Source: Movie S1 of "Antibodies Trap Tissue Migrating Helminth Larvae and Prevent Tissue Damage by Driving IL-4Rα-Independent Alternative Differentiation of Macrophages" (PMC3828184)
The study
The authors infect mice with the natural mouse roundworm Heligmosomoides polygyrus bakeri, clear the worms with a drug, infect again with 200 larvae (challenge infection), and test what antibodies, antibody receptors and macrophages do to larvae that have entered the gut wall.

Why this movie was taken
It is part of the comparison of larvae inside intestinal granulomas of wildtype (C57BL/6) mice, mice without antibodies (JH-/-) and mice without activating Fc receptors (FcRγ-/-). Four days after challenge, a piece of upper duodenum was removed, flattened between two glass slides and filmed by light microscopy (10x objective); so the tissue is ex vivo, although the caption says in vivo. No fluorescent marker is described. Each recording is 20 frames, 3 s apart, over 60 s. The file seems to join several example recordings; their order, and the genotype in the first and last frames, is unsure, as those frames carry no label. No scale bar is given.

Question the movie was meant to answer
How much do larvae in the gut wall move over one minute, and does this differ between the three kinds of mice?

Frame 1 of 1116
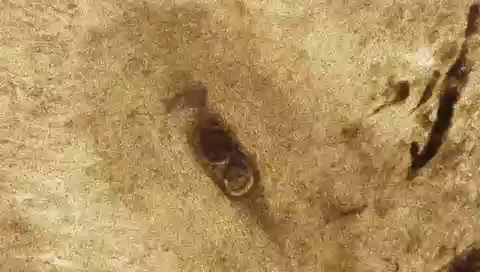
A parasitic worm larva is probably lying coiled in a host-built granuloma in the mouse duodenal wall: the dark, elongated nodule holds a curved, refractile band that fits a loop of its body. No stain is described, so contrast comes from the tissue absorbing light and the cuticle bending it. The darker nodule and its tapering ends probably reflect densely packed host cells, though the frame cannot identify them. The dark branching tract nearby may be a blood-filled vessel.

From other work, swallowed *H. polygyrus* larvae burrow into the gut wall within about a day, grow and moult there, and return to the lumen as adults after roughly a week. On reinfection, memory Th2 cells release IL-4 and IL-13, which recruit and alternatively activate macrophages around the larvae. Antibodies could coat the worm and let these macrophages grip it, through activating Fc receptors or by other routes such as complement. Comparing wildtype, JH-/- and FcRγ-/- mice tests which of these arms restrains the larva, with its writhing as the readout.

At day four the larva should still be in its tissue phase, as its enclosed position suggests. One still frame cannot tell a trapped or dying worm from a resting one, and the genotype here is unlabelled.

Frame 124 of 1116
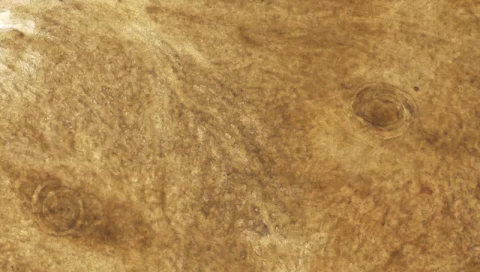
The larva in the first granuloma stays almost still: through most of that recording its loops keep the same shape and place, and the surrounding nodule does not shift. That field is now labelled C57BL/6, so the opening frame was wildtype too. The darker half of the nodule, which I read only as dense host cells, also holds a coil, so this is either one larva folded into two loops or two larvae side by side.

Stillness fits a worm held by antibody-guided macrophages, probably weakened or starved of energy, but a resting or dead larva, or one pressed by the slides, would look the same. The untreated comparison must come from the other mice.

The film then cuts to different tissue, where two larvae lie separately as tight, clear coils, with less dark material around them, especially the one farther from the dark patch. That could mean fewer host cells, or only thinner tissue or different lighting. Its genotype is not yet labelled, and one frame cannot show movement.

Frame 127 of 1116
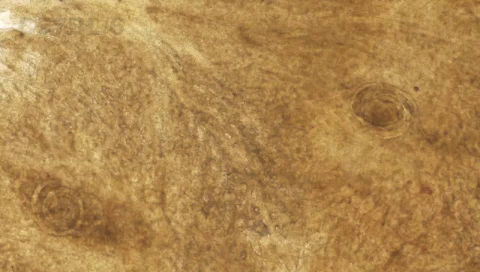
Neither larva has moved: both coils keep the same turns and position, and the gut tissue around them is unchanged. This says almost nothing about restraint, because if the first recording's 20 exposures filled about 120 film frames, these two frames are at most one 3 s exposure apart and may be the same exposure repeated.

What is new is the host. A faint label now coming up appears to read C57BL/6, so these larvae also sit in a wildtype gut, with antibodies and activating Fc receptors available. The sparser dark material around them, especially the coil farther from the dark patch, therefore cannot be put down to a missing antibody or receptor. It more likely reflects granulomas varying within one genotype, perhaps in how many host cells have gathered, or simply tissue thickness. Whether these less densely surrounded worms are held as still as the first is for the rest of this recording to show.

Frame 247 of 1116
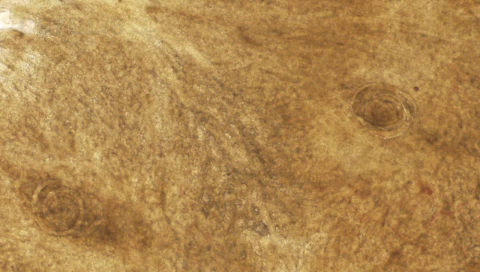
Both larvae stay coiled and motionless through what is probably the whole one-minute recording: each keeps the same turns in the same place, and the surrounding gut wall is neither pushed nor pulled. The label is now clear and confirms a C57BL/6 host, so every wildtype larva shown so far is essentially still. A short twitch between the sampled moments cannot be ruled out.

The larva with little dark material around it is as quiet as its neighbour, so a visibly dense nodule does not seem necessary for immobility. If macrophages are responsible, a thin layer gripping the antibody-coated cuticle might be enough, or the worm's muscles may already be impaired. The smooth, intact coils show no obvious breakdown of the body, but they cannot separate a living, disabled larva from a resting or recently dead one. Slide pressure or cooling could also quiet them; larvae moving in JH-/- or FcRγ-/- tissue prepared the same way would weaken that explanation.

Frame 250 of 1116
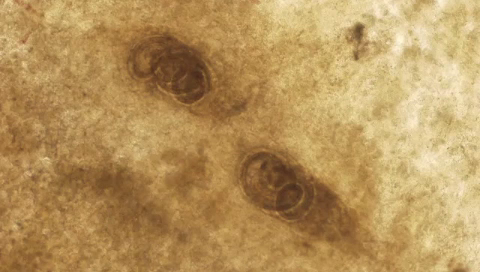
The film has moved to another piece of gut, where two larvae lie coiled in neighbouring nodules, so the change of position and shape is not worm movement. The second recording lasted about as long as the first, which supports the reading that those two wildtype larvae stayed still for the full minute.

These larvae are folded differently: their body loops cross over one another, with a small loop lying across a larger one, instead of nesting as neat rings. This could be a pose caught during writhing, or just a resting coil seen from another angle. Darker tissue surrounds both worms and, beside one, extends as a tapering tail, probably gathered host cells, though a larva's own thickness and gut contents also darken it.

The genotype is not yet labelled. If this is JH-/- or FcRγ-/- tissue, it would suggest that host cells can still gather without that arm, leaving open whether they can hold the worm. Too little time has passed to judge movement.

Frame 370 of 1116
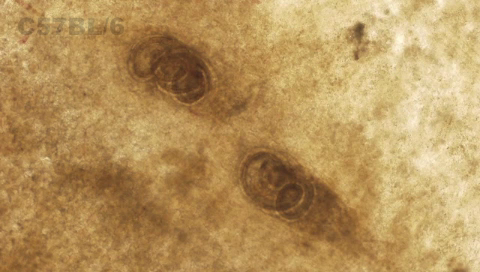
Both larvae hold their poses for what is probably the full minute, and the label shows that this host is also C57BL/6. Each small loop still crosses its larger one at the same place, and the nodules and the tapering tail beside one worm do not shift. Faint differences in shading inside the coils are too slight to count as movement.

The crossed loops I thought might be a pose caught during writhing are therefore a held posture in wildtype tissue, and they say nothing about granulomas lacking antibody or Fc receptors. A larva that could push freely would probably slide these loops over one another, so their stillness suggests either that surrounding cells hold the body or that its muscles are barely contracting. The movie cannot tell these apart.

Three wildtype fields now agree across different coil shapes and tissue densities, which makes one unusually quiet worm a poor explanation. All share the same slide preparation, however, so the mutant mice remain the needed comparison.

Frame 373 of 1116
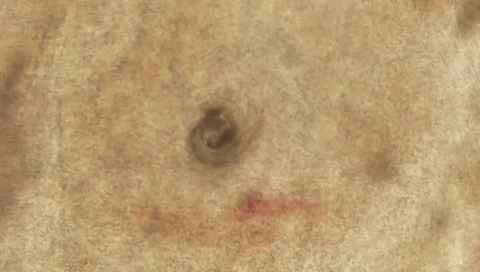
A single larva now lies coiled in a different piece of gut, because the film has cut to a fourth recording; the change from two worms to one is not movement. The third wildtype recording ended with both larvae still in their crossed loops.

This worm forms a compact, dark coil with a blurred outline and little dense material beyond it, so no broad, tapering nodule is obvious. That could mean fewer host cells have gathered, or only that the worm lies deeper and out of focus. A faint arc beside the coil may be another stretch of its body, a capsule edge or tissue it has pushed aside. The reddish streak nearby is probably blood, in a small vessel or leaked from one, but nothing ties it to the larva.

The host is not yet labelled, so sparse surroundings cannot be blamed on missing antibody or Fc receptors, especially as one wildtype larva looked similarly bare. The coil is unchanged since the cut, but that is too brief to judge movement.

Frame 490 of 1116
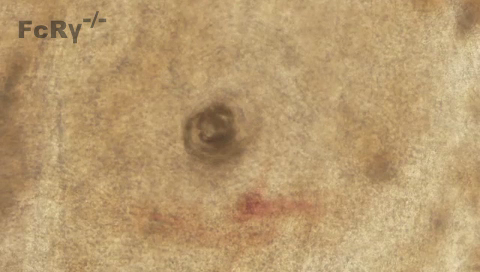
This larva is alive and moving within its pocket, the first clear worm movement in the film, and its host is now labelled FcRγ-/-. For roughly the first 20 s its coil alters only gently; then its inner loops and the dark patch where they overlap swing to one side, return most of the way toward their earlier arrangement, and swing out again about 20 s after the first swing. The blood streak and surrounding gut wall stay put, so the worm is moving rather than the tissue drifting. It does not travel: the coil flexes back and forth in place, as if its body-wall muscles work but the pocket still confines it.

These mice can make antibody, but lack the signalling chain their activating Fc receptors need. Macrophages are probably less able to grip or disable the antibody-coated worm, although other Fc receptor-bearing cells could contribute. The motion also weakens slide pressure or cooling as a general explanation for the still wildtype larvae.

Sparse surroundings alone seem insufficient, since a similarly bare wildtype larva stayed quiet, but this is one worm, and JH-/- tissue is still to come.

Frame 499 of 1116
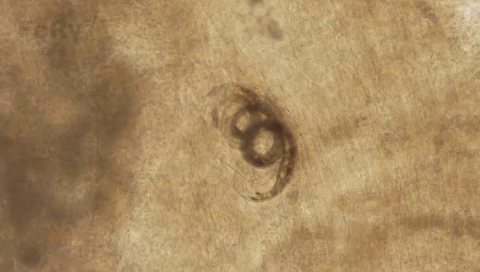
The first FcRγ-/- larva is still turning when its recording ends: its inner loops shift once more inside the pocket while the blood streak stays put, so its muscles work for essentially the whole minute.

The film then cuts to a different larva, and a faint label coming up appears to read FcRγ-/- again. This worm's body is wound into two linked, tight loops with a longer stretch arching alongside. A clear, thin-edged space with fine creases lies within that arch, and pale curved bands flank the other end. The space could be spare room in the pocket, which would let the worm slide, or a shed cuticle, since larvae are known to moult in the gut wall around this age; the bands may be pocket wall or deeper coils. No dense cuff of host cells is obvious, though thin tissue could look the same.

The worm has not moved since the cut, but this is at most about one exposure. If it also writhes, the motion is less likely to be one worm's quirk.

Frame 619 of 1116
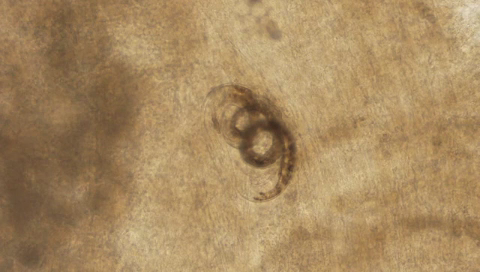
This larva contracts one end of its body while the rest holds still, and the label confirms an FcRγ-/- host. For about the first half of the minute little happens; then the long arching stretch draws inward and bends, its tapered tip slides back by roughly a quarter of a body width, and small folds appear along its side. The two linked loops move no more than the slight drift of the tissue, so this is local muscle work rather than a whole-body roll or a change of focus alone. At the other end a rounder loop becomes clearer within the pale bands, which are therefore more likely worm body than pocket wall.

It does not move as vigorously as the first FcRγ-/- larva, so losing activating Fc receptor signalling does not make every worm equally active. Complement or another antibody-dependent route could still restrain some larvae, or this one may be resting, perhaps around a moult. The clear space beside the moving end keeps its thin edge and many of its fine creases, so the worm slides against something that does not follow it: spare room in the pocket or a loosened cuticle, which the movie cannot tell apart. That leaves one larva moving its whole coil and one moving only an end in this genotype.

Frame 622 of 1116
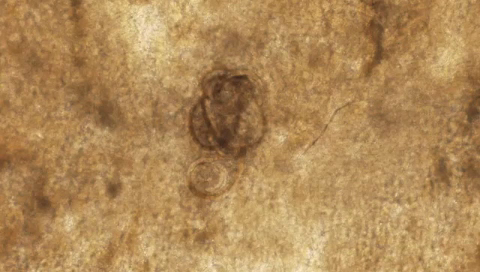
A different larva now sits in the gut wall, because the film has cut to a sixth recording; the changed shape is not worm movement. The second FcRγ-/- larva ended still locked in its two linked loops.

This worm folds much of its body into a rounded bundle whose loops cross at steep angles instead of stacking as neat rings, and the bundle's smooth outer edge probably marks the outermost coil or the wall of a snug pocket. A paler ring just outside it could be a thin, clear end of the same worm curled out of the bundle, a second larva, or a shed cuticle. No broad, dense nodule is obvious around either, though thickness and focus limit that reading.

The host is not yet labelled. Three wildtype fields came first, so this may be a third FcRγ-/- one, but that is a guess. Tangled loops also proved motionless in wildtype tissue, so this posture alone cannot show that the worm is active, and too little time has passed since the cut to judge.

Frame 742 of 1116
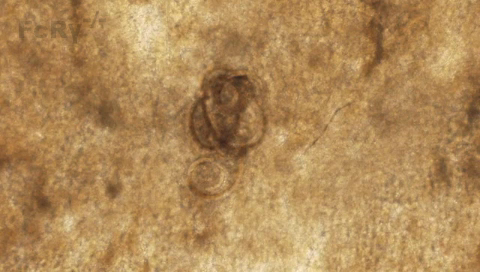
Granular material streams past this larva while the worm itself stays almost still; the label confirms a third FcRγ-/- host. A narrow band encloses both the folded bundle and the pale ring, and the texture in it slides along both flanks in the same direction, meeting beyond the pale ring, where the activity continues as a narrow strip into the tissue. The slide is steady on one side, reaching about a twentieth of the bundle's length per 3 s exposure, and slower on the other. Tissue just outside does not move, so drift and focus are poor explanations.

The band probably is slack space or a channel around the worm, with fluid, debris or loose cells being squeezed through it, perhaps by pressure from the slides. A vessel or lymphatic lying over the worm could look the same, and nothing identifies the material. Its smooth one-way motion does not need worm muscle.

Within the bundle the loops keep their places, apart from one long turn that shifts slightly and returns, which could be a weak contraction or a push from the stream. The pale ring stays fixed; sharing the band makes it more likely part of the same nest, as resting body, a second quiet larva or a shed cuticle. FcRγ-/- tissue has now shown one vigorous larva, one moving only an end and one nearly still, so loss of this arm may release worms only variably.

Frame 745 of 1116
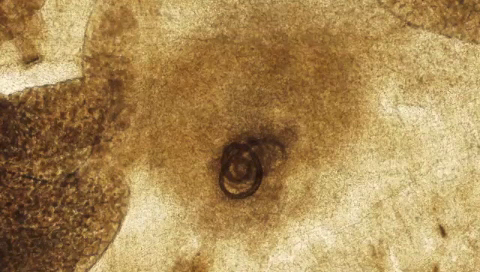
A new larva now lies coiled in another piece of gut, because the film has cut to a seventh recording; the third FcRγ-/- larva held its folded bundle until that recording ended.

This worm winds most of its body into sharp, nested rings, while a fainter loop reaches into a dark smudge beside them. The loop is probably another stretch of the same worm lying deeper, and the smudge could be gathered host cells or a little blood. A broad, diffuse zone of denser tissue surrounds the coil, which could be a cell-rich granuloma or simply thicker gut wall. The granular, smooth-edged lobes nearby are probably villi or a fold of mucosa pressed flat, unrelated to the worm.

After three recordings each of wildtype and FcRγ-/- tissue, this may be the first JH-/- host, but no label confirms that. If so, the dense zone would hint that cells can gather without antibody. The coil is unchanged since the cut, which is too brief to judge movement.

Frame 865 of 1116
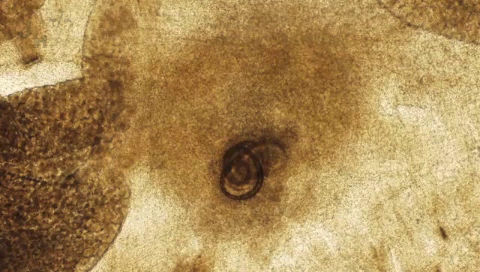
The larva is alive and slowly creeping within its coil, and the label confirms a JH-/- host, which makes no antibody. Over about a minute the inner rings shift steadily inside the outer one, and the turn at the top of the coil moves until it runs as one smooth band into the side loop, whose far arc hardly changes. The dark smudge, villus-like lobes and gut wall hold their places apart from a drift smaller than the worm's own shift, so most of this is worm movement, though a slight tilt or focus change could add to it. The smooth join supports the side loop being the worm's own body, while the fixed smudge is more likely host cells or blood.

The movement is gradual and small beside the back-and-forth swinging of the first FcRγ-/- larva, and the worm does not leave its pocket, so its muscles still contract but something confines it. Without antibody on the cuticle, macrophages probably lack a key foothold for gripping or disabling it. The unchanged dense zone hints that cells can gather without antibody, though thick tissue remains possible. JH-/- mice also lack mature B cells, so missing B cell help to T cells could contribute. This is one worm.

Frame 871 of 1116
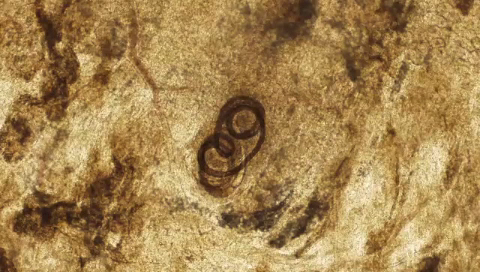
A different larva now lies coiled in another piece of gut, because the film has cut to an eighth recording; the first JH-/- larva simply held its last pose until the cut.

This worm winds its body into two linked sets of rings, with a small loop where they meet and a long outer turn spanning both. A pale, thin-edged zone at one end could be slack space in its pocket, a deeper coil or a shed cuticle. No dense cuff hugs the worm: the dark clumps stand apart from it, and could be host cells, blood or gut contents. The thin, forked tract nearby is probably a small vessel, and its fixed branch point should help separate worm movement from tissue drift.

The host is not yet labelled; a second JH-/- mouse is likely from the order so far. Similar linked loops stayed nearly still in an FcRγ-/- host, so posture predicts little. The coil is unchanged since the cut, too briefly to judge movement.

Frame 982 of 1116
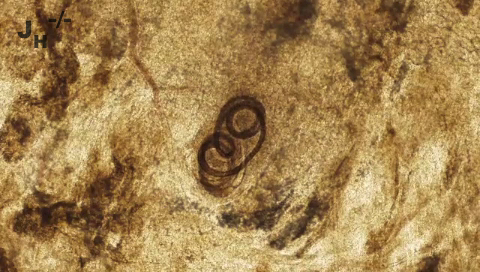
This larva makes brief, small flexes within a pose that otherwise holds for the minute, and the label confirms a second JH-/- host. One ring set shifts slightly early on and stays shifted, while the long outer turn kinks locally and straightens again more than once. Each of these is only about a tenth of a body width, and the small loop between the ring sets keeps its shape. The forked vessel barely moves, and the dark clumps beyond the worm only creep a little the other way, so drift does not explain flexes that come and go. Working muscle probably does.

Without antibody, neither Fc receptors nor antibody-triggered complement can explain why this worm moves so little. Antibody-independent restraint, perhaps by Th2-driven macrophages, is possible, but so is a resting phase or a snug pocket. A near-still pose alone therefore cannot prove antibody-dependent trapping in wildtype mice. The pale, thin-edged zone also stays fixed, leaving its identity open. JH-/- tissue has now shown one larva that creeps steadily and one that only flexes briefly.

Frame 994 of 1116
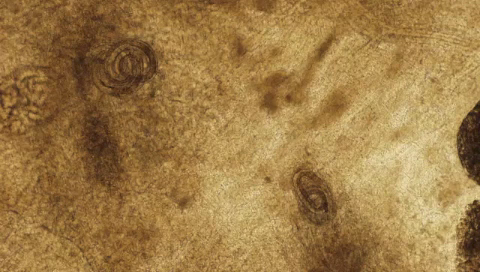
Two separate larvae now lie coiled in another piece of gut wall, because the film has cut to a ninth recording. The second JH-/- larva kept its linked rings to the end, so it adds no new sign of strong movement.

One new worm winds into nearly round, overlapping rings beside a diffuse dark zone. The other is folded into a narrow oval with a thin rim, probably its pocket wall or outermost turn. Neither has a dense cuff of host cells pressed around it. Both bodies look thinner and paler than the last worm's, which could mean less growth, but depth, lighting or an unstated change in magnification could also explain it.

The order so far predicts a third JH-/- host, though no label confirms it. Having two larvae in one field should help: if one coil shifts while its neighbour and the tissue stay put, drift is excluded. Too little time has passed since the cut to judge movement.

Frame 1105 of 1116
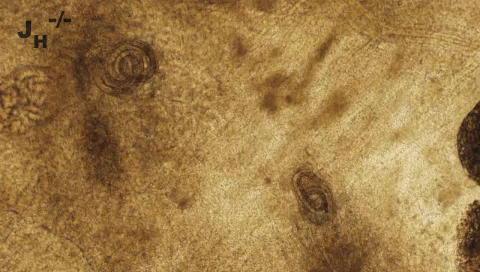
The larva wound in near-round rings is alive and slowly sliding its outer turns on the side facing the dark zone, while its oval neighbour keeps the same folds; the label confirms a third JH-/- host. Little happens in the first 20 s or so; then the overlapping arcs at that edge of the coil creep past one another, while the central loops and the opposite side stay nearly as they were. The shift is small, but the neighbour and gut wall stay put, which excludes drift and makes a general focus change less likely. The worm's muscles therefore still contract, weakly or slowly, in a pocket that still confines it.

Without antibody, the still neighbour again suggests that rest, a tight pocket or antibody-independent restraint can quiet a larva. Across the film, no wildtype larva visibly moved, whereas some larvae in both mutants did. That fits antibody acting partly through activating Fc receptors, probably helping macrophages hold or disable worms, but so few larvae and such uneven movement cannot prove it, and the macrophages themselves are never identified here.

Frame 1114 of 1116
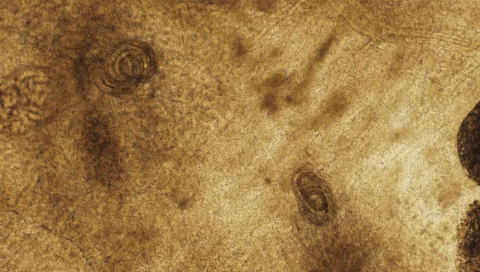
Neither JH-/- larva visibly changes its coil before the film ends: the round worm keeps the arrangement of outer turns it had reached, and its oval neighbour keeps its folds. Only about one or two exposures, some 3 to 6 s, separate these views, so this pause does not mean the round worm has stopped. It suits slow muscle contraction rather than continuous writhing. The label fades while the same tissue stays in view, so these last frames also belong to the JH-/- host.

The film therefore ends with a difference in how often and how much larvae move, not a clean split between mice. Antibody and Fc receptor signalling probably help host cells restrain or weaken the worm, while quiet mutant larvae leave room for antibody-independent restraint or rest. Other work leaves that room too: vaccinated mice lacking both FcRγ and complement C3 stayed immune (PMC4376884), and STAT6-regulated genes in gut epithelium proved necessary for trapping on reinfection (PMC10109486). Counting many larvae, testing whether still ones recover once freed from tissue, and labelling macrophages on the cuticle would separate gripping from disabling or killing.

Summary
*H. polygyrus* larvae burrow into the gut wall, where Th2 memory and antibody are thought to help macrophages hold or disable them. Nine recordings, each about 60 s long and filling 124 film frames, show coiled larvae four days after challenge.

Wildtype larvae (frames 1–370) change no more than the tissue around them, whether in dense nodules or barer tissue. In FcRγ-/- mice, which make antibody but lack activating Fc receptor signalling, one larva swings its coils back and forth (373–495), one draws in only one end (499–619), and one stays almost still while granular material streams around it (622–742). In JH-/- mice, which lack antibody, movement is smaller: one larva creeps within its coil (745–865), one makes brief flexes (871–982), and in the last field (994–1105) a round coil slides its outer turns slowly while its oval neighbour stays still.

Every moving worm stays in its pocket, so its muscles work but something still confines it. Antibody probably adds to that restraint, partly through Fc receptors. No host cell is identified, so the step from antibody to stillness is inferred.

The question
The movie answers it partly. No wildtype larva visibly moves (1–124, 127–247, 250–370). Some mutant larvae do, strongly in one FcRγ-/- worm (373–495) and weakly elsewhere (499–619, 745–865, 871–982, 994–1105). The movement is flexing or sliding in place, not travel, and fixed landmarks or a still neighbour exclude tissue drift.

The genotypes overlap, because the third FcRγ-/- bundle (622–742) and the oval JH-/- worm (994–1114) are almost still. With only three fields per genotype, probably chosen as examples, the two mutants cannot be ranked. Very small wildtype movements may be lost in the compressed film, and the darkest nodule could hide inner movement. Stillness also cannot separate gripping from weakness, rest or death. In other settings, vaccinated mice stayed immune without FcRγ and complement C3 (PMC4376884), and larval trapping needed STAT6-regulated genes in gut epithelium, with alternatively activated macrophages alone not sufficient (PMC10109486).

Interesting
1. Neighbouring JH-/- larvae behave differently: the round coil slides its outer turns while the oval one stays still (994–1105). Moulting rest, a tighter pocket or antibody-independent restraint could explain this. I am fairly sure of the difference, but not of its cause. Longer recordings, followed by dissecting and staging each worm, would test it.

2. Granular material flows one way along both flanks of a nearly still FcRγ-/- larva (622–742), at up to about a twentieth of the bundle's length every 3 s. The worm probably lies in slack, fluid-filled space that slide pressure drains, though an overlying vessel or lymphatic could look alike. I am confident of the motion, not of what flows. Staining vessel lining and leukocytes, and filming without pressure, would test it.

3. Moving larvae stay within a nearly fixed outline, even without antibody (745–865, 994–1105). The pocket wall, perhaps matrix or muscle, may confine worms separately from any cell grip. I am moderately sure, though one minute is short. Staining collagen, muscle and macrophages, then loosening the matrix with enzymes, would separate these.

4. Two wildtype nodules taper into dark tails (1, 370) that are not obvious beside most mutant larvae. Host cells may collect along the burrow, possibly helped by antibody. I have low confidence, as thickness varies and diffuse dark tissue also lies near the last JH-/- larvae (1114). Blinded sections stained for macrophages and eosinophils would test it.

